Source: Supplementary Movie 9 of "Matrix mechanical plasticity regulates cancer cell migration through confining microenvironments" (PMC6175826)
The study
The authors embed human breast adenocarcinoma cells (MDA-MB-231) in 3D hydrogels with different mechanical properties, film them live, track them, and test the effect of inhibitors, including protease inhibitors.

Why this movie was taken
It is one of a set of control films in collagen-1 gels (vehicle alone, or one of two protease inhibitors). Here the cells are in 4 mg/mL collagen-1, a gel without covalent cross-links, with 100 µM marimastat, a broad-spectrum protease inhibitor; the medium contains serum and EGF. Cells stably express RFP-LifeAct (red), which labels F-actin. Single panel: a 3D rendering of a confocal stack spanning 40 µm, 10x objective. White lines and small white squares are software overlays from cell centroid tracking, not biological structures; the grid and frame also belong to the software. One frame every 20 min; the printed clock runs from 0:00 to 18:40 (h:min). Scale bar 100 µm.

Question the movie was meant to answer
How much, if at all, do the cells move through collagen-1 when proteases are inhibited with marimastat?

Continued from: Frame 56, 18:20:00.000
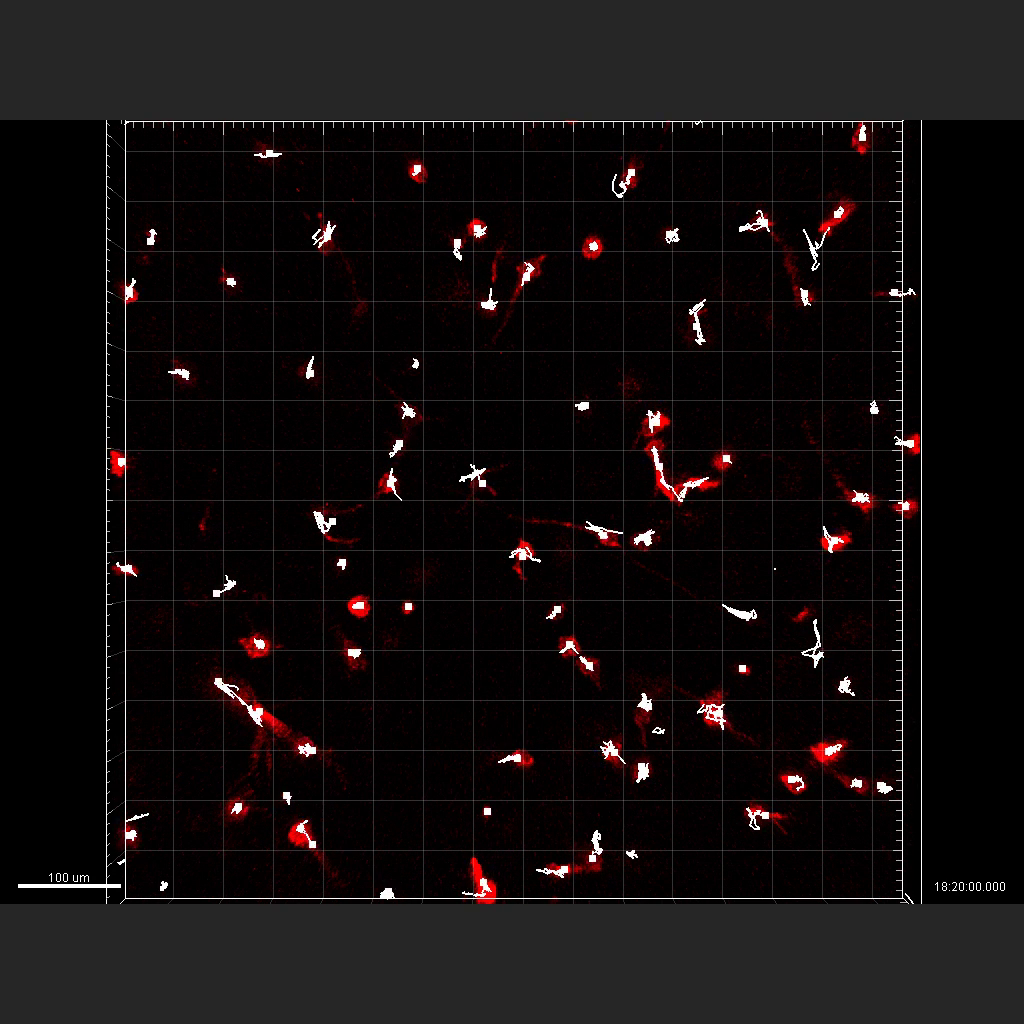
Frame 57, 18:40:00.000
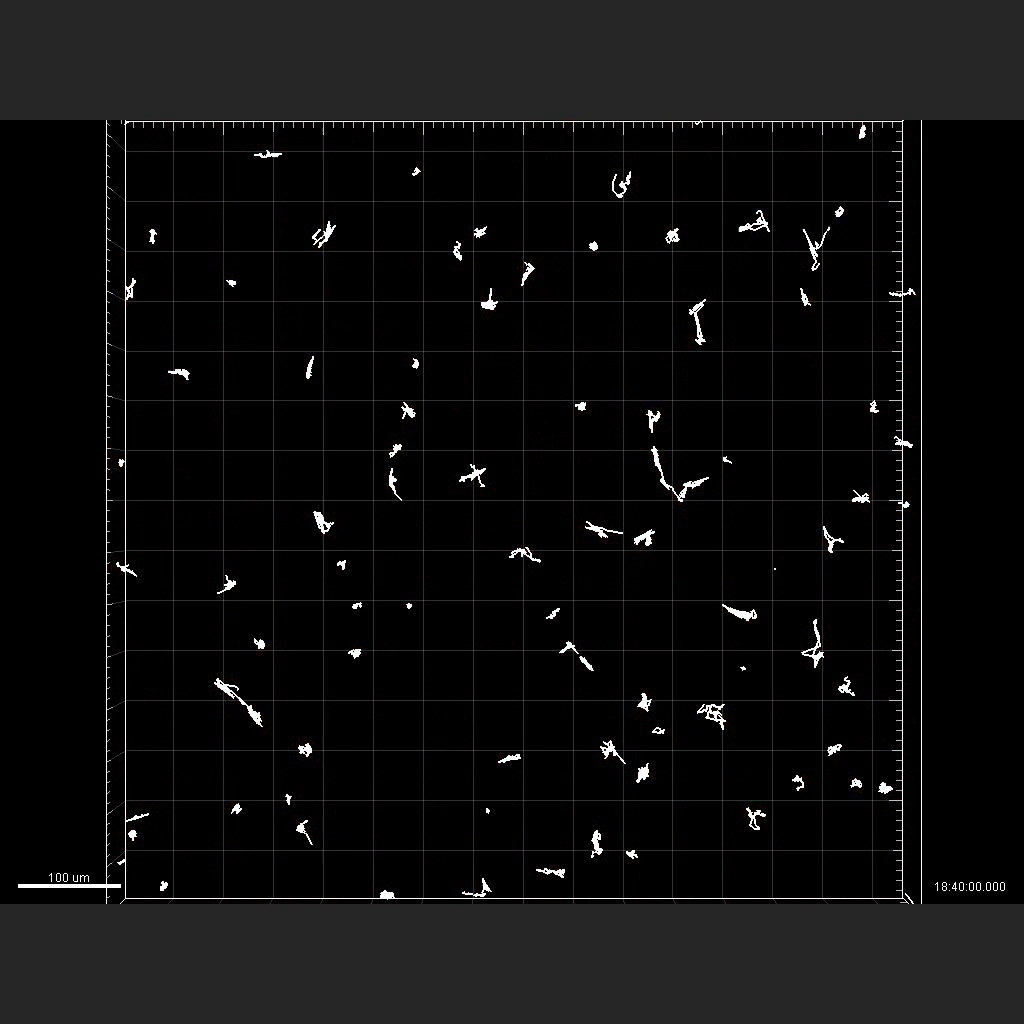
The cells cannot be read at this last time point: LifeAct vanishes from every cell at once, bright or faint, along with the background speckle. Actin disassembly or death would not strike all cells so uniformly within 20 min, and the companion vehicle and GM6001 films go blank at the same final frame, so this is an empty frame.

The bare tracks instead summarize the film. Most cells leave knots or short back-and-forth strokes spanning roughly 10–30 µm, with a median of about 18 µm, about a cell length. Displacement also grows far more slowly than time, from about 6 µm in 1 h to only 11 µm in 6 h, as expected when bodies jiggle around an anchor while protrusions come and go. The few longest, about 45–65 µm, include those of the V-shaped group and a lower-left cell, where they run along elongated bodies, so part of that length probably reflects actin redistribution or marker jumps.

Net migration is therefore small but not strictly zero. The vehicle film gives nearly the same values, so marimastat shows no clear effect on movement here, and slow baseline motility in this gel is enough to explain the short tracks. Confinement of the nucleus remains a possible cause in both conditions, unproven in either.

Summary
These breast cancer cells probe collagen with actin-rich protrusions, but with MMPs inhibited their bodies rarely follow. At 0:00 many are rounded and others are spindle-shaped or forked. By 0:40 several processes have been withdrawn, and by 1:40 others have regrown, so rounding is reversible. From 3:00 to 7:00 some cells hold processes for an hour or more, reaching about 100 µm in the V-shaped group, where one collapses to a stub by 8:00 while its body stays put. The cycle repeats: new extension by 9:20 and loss by 12:20. From about 11:40 a dim cell at lower left builds a thick actin-rich shaft that reaches its neighbour by 14:20, branches by 16:00 and persists to 18:20. The final frame at 18:40 is empty, as it is in the companion films.

Actin assembly probably drives extension, and actomyosin tension probably drives collapse when grip or fibrils fail. The body may be held by a nucleus too large for the pores, but neither nuclei, myosin nor collagen is labelled.

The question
The cells move very little. Over 18 h most tracks span about 10–30 µm (median about 18 µm) and fold back on themselves; the median net displacement over 12 h or more is about 8 µm. The longest tracks span about 45–65 µm, and part of that reflects actin redistribution or marker jumps along elongated cells.

Marimastat is not shown to be the cause. In the vehicle film of the same gel the median span is about 19 µm and net displacement about 8 µm, and GM6001 looks the same. Cells in this collagen barely migrate with or without inhibitor, so these films leave little migration for an inhibitor to remove. Elsewhere, GM6001 greatly reduced invasion of human breast cancer cells into collagen (PMC7272586), so this result may be specific to gel and assay. One film per condition, no measure of collagen cleavage and hidden movement in depth limit the comparison.

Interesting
First, thin processes reach about 100 µm without carrying the body; the spindle-shaped cell below centre keeps one of about 80 µm from 9:20 to the end. Protrusion and retraction around fixed bodies also occur in vehicle, so the uncoupling probably belongs to the cells in this gel rather than to lost proteolysis. I am confident of the uncoupling, unsure of the cause. Label nuclei and image fibrils by reflection, then vary pore size or soften nuclei by lamin A/C depletion.

Second, some processes build over hours and collapse within 20–60 min, as at 7:00–8:00 and 12:00–12:20. This suggests sudden failure of adhesions or weakly bonded fibrils under tension. Confidence is moderate, because fading affects dim cells. Track fibril recoil, inhibit myosin with blebbistatin, or cross-link the collagen.

Third, the lower-left cell's brightest LifeAct ends about 55 µm from where it began, while its rear dims. This could be the one real advance in the field, or a cell stretched toward its neighbour; the actin shift is clear, its meaning is not. A nuclear label would decide, and a collagen-cleavage reporter would show whether MMPs were truly blocked.

